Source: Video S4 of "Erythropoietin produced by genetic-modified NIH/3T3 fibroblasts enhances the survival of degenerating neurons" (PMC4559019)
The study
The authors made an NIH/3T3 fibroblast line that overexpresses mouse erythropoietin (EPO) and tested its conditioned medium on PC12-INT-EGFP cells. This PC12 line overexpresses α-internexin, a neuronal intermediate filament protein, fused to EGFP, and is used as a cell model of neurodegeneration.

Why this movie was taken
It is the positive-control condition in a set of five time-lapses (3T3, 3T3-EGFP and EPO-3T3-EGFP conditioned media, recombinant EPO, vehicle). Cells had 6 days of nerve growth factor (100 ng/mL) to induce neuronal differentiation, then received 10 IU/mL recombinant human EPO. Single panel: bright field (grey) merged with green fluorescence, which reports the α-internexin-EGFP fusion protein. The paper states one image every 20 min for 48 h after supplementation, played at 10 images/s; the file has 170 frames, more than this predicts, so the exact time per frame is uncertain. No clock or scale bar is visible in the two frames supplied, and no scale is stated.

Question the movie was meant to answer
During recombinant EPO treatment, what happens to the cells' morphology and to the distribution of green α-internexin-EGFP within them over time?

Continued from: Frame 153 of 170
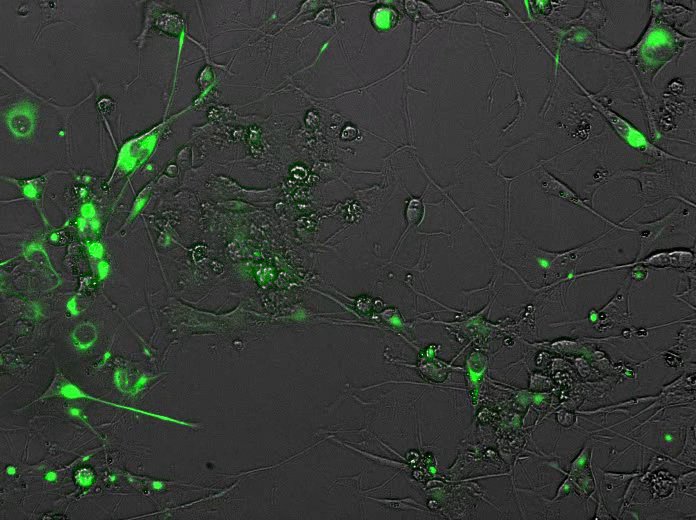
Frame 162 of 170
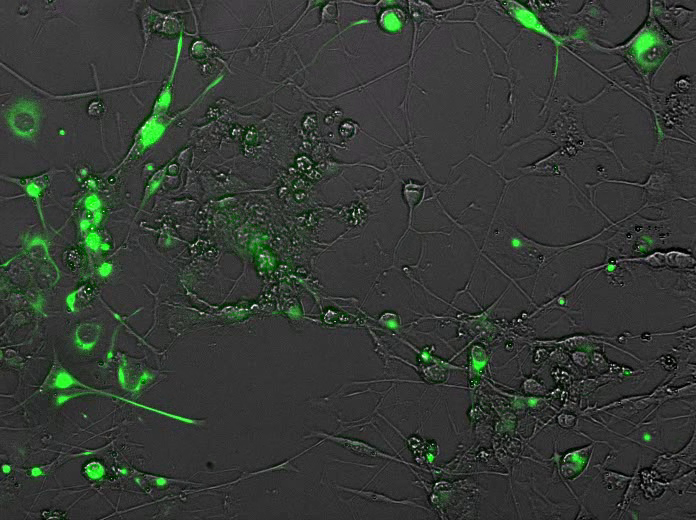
Cell movement is still carrying α-internexin-EGFP around the culture. The upper-right cell glides its soma steadily back along the upper process, as far as the bright side branch, leaving a thin trailing process with faint signal. Such directed translocation shows that its adhesion and contraction machinery still works despite the load. In the upper-left cell, the load elongates and an upper mass gradually shifts into the upward process, leaving a larger mass behind. This could be tension drawing out the soma or two overlapping cells separating; the cell does not round up first as the earlier dividing cells did.

Support is changing elsewhere. The small round cell above the left group loses its thin process. In the final frame, the granular sheet along the large cluster's lower edge abruptly draws into a refractile band continuous with the cluster's core, while a flat, spread margin persists beneath it; contraction of overlying cells fits better than detachment of the flat cell. A spread lower-right cell rounds up; division or stress is possible. At lower left, the leading process barely advances. Without the vehicle comparison, none of this shows protection by EPO.

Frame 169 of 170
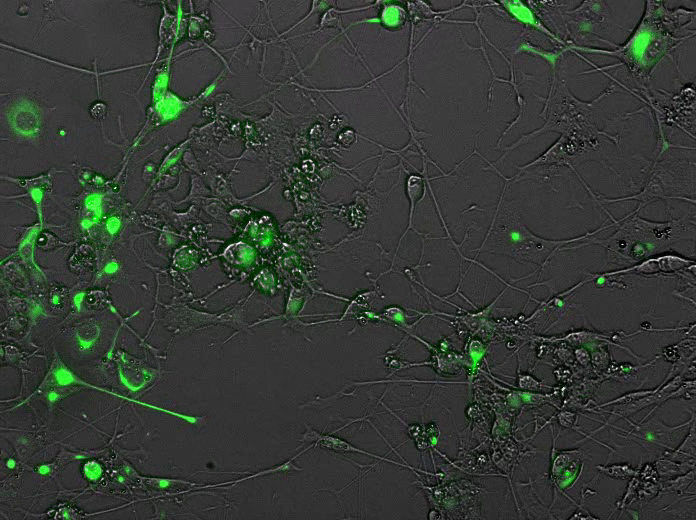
The core of the large cluster loses its spread form and balls up. Continuing the contraction begun at its lower edge, its flat, granular, faintly fluorescent sheet draws in quickly early in the interval, then resolves into a tight mound of rounded, refractile bodies that persists. Weakening adhesion with cortical contraction would fit, and the α-internexin-EGFP probably brightens because the cells become thicker and more compact, not through synthesis. Degeneration or clustered mitotic rounding are possible, but no daughters are seen. The thin, flat cell along the cluster's lower edge stays spread, so adhesion has not failed everywhere.

The upper-left cell shifts its soma upward while its right process loses most of its signal; late on, a small fluorescent bead appears in the trailing process, so some protein is left behind or transported there. At upper right, the bright downward branch retracts abruptly into a short stub. The lower-left leading process remains stalled, its tip swelling.

The load is still redistributed rather than clearly cleared, and EPO's contribution remains unresolved without the vehicle.

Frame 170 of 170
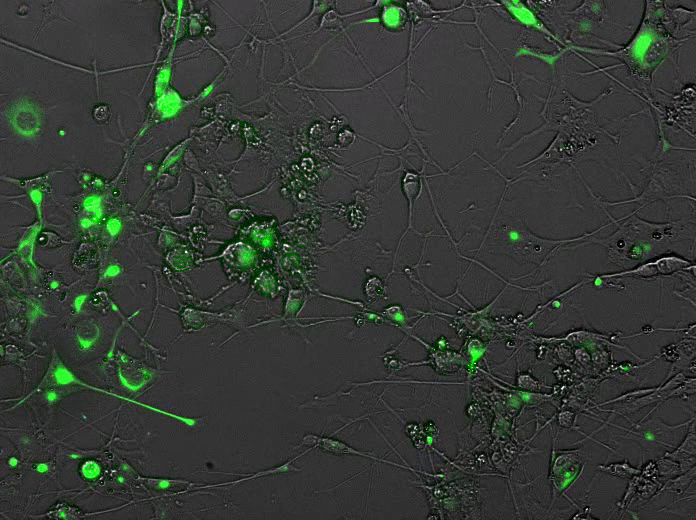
Over this single step the system barely changes, apart from a few fast shape changes at the large cluster's lower margin. The flat cell there gathers one end into a thicker, granular, rounded body while the rest stays spread, so it probably still contracts against its attachments; a second cell moving onto it could look similar. Toward the lower-right cluster, a dim, irregular cell beside the connecting process becomes a compact round body. Detachment, early degeneration or mitotic entry would all fit, and the movie ends before its fate shows. At the left group's base, a small loaded body shifts upward.

The balled-up core persists without visible daughters, and the upper-left, upper-right and lower-left cells keep their α-internexin-EGFP largely in place. The recording therefore ends with dense accumulations remaining in many cells, alongside probable deaths, divisions and motility. It shows redistribution without clear intracellular clearance; whether EPO improved survival requires the vehicle comparison.

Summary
NGF-differentiated PC12 cells overproduce α-internexin-EGFP. Many hold it in dense soma masses, probably because assembly and accumulation outpace export into neurites. Times are frame numbers: at 20 min each, 170 frames would span about 56 h, not the stated 48 h.

Loaded cells remained active. Two bright round cells divided by frame 8; another rounded at 55 and was two bodies by 57, its daughters' fainter signal re-concentrating by 78; a third division (112–114) shared the accumulation very unequally. Accumulations deformed into bands, rings, caps and wedges as cells spread, contracted and moved. The upper-right cell repeatedly translocated its soma, and the lower-left cell (116–144) drove out a long fluorescent leading process.

Other cells failed. Some lost signal between neighbouring frames (8–9, 26–27), by lysis or detachment. A cell on the large cluster's lower edge filled with compartments (about 78–108), collapsed (116), swelled (131–134) and ruptured (135–136). Fine neurites appeared to thin around 153, and the large cluster's core balled up from 162. Dense accumulations persisted at 170.

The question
Partly answered. During recombinant EPO treatment, morphology was mixed: many cells kept or extended processes, moved or divided, while others rounded, retracted or probably died (9, 27, 56, 108, 136, 170). α-Internexin-EGFP stayed mostly in somas, shifting between compact masses, perinuclear rings and bands, and entering some processes (78, 108, 134, 170). Intracellular clearance was not clearly seen: dimming followed division (65) or rupture (136), and brightening often accompanied contraction or overlap. Cells entering and leaving the field prevent a reliable survival count. The vehicle movie also shows motile, process-bearing cells and a large loaded cell that swells and loses its signal (its frames 136–137), so those behaviours are not specific to EPO. Its field starts with far less fluorescent area, so one field of each cannot show whether EPO reduced degeneration or promoted neurite growth; that needs quantified replicates.

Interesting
1. Loaded cells divide despite six days of NGF (1–8, 55–57, 112–114); in one case the protein disperses, then regathers (78), in another one daughter takes most of it. Mitotic filament disassembly followed by reassembly could explain the first, an undissolved aggregate the second. Division is near certain; the mechanisms are guesses. Test: a DNA marker and cell-cycle reporter, FRAP of EGFP, and phospho-filament staining, with and without EPO.

2. Round compartments enlarge within a loaded cell before collapse, swelling and rupture (78–136). This could be vacuolation leading to secondary necrosis, or ingested bodies. The sequence is fairly secure; the cause is not, though earlier work found caspase-3 activation in this line (PMC3428284). Test: lysosome and endosome dyes, annexin V, a caspase reporter and propidium iodide, plus caspase or vacuolation inhibitors.

3. Loaded somas travel along processes (upper right, 108–162), and a leading process can extend while its soma stalls (lower left, 134–144). This resembles neuronal soma translocation, suggesting that bulk accumulation need not block motility. The movement is clear; the mechanism is unknown. Test: track centrosome and nucleus, inhibit myosin II or dynein, and relate speed to EGFP load.

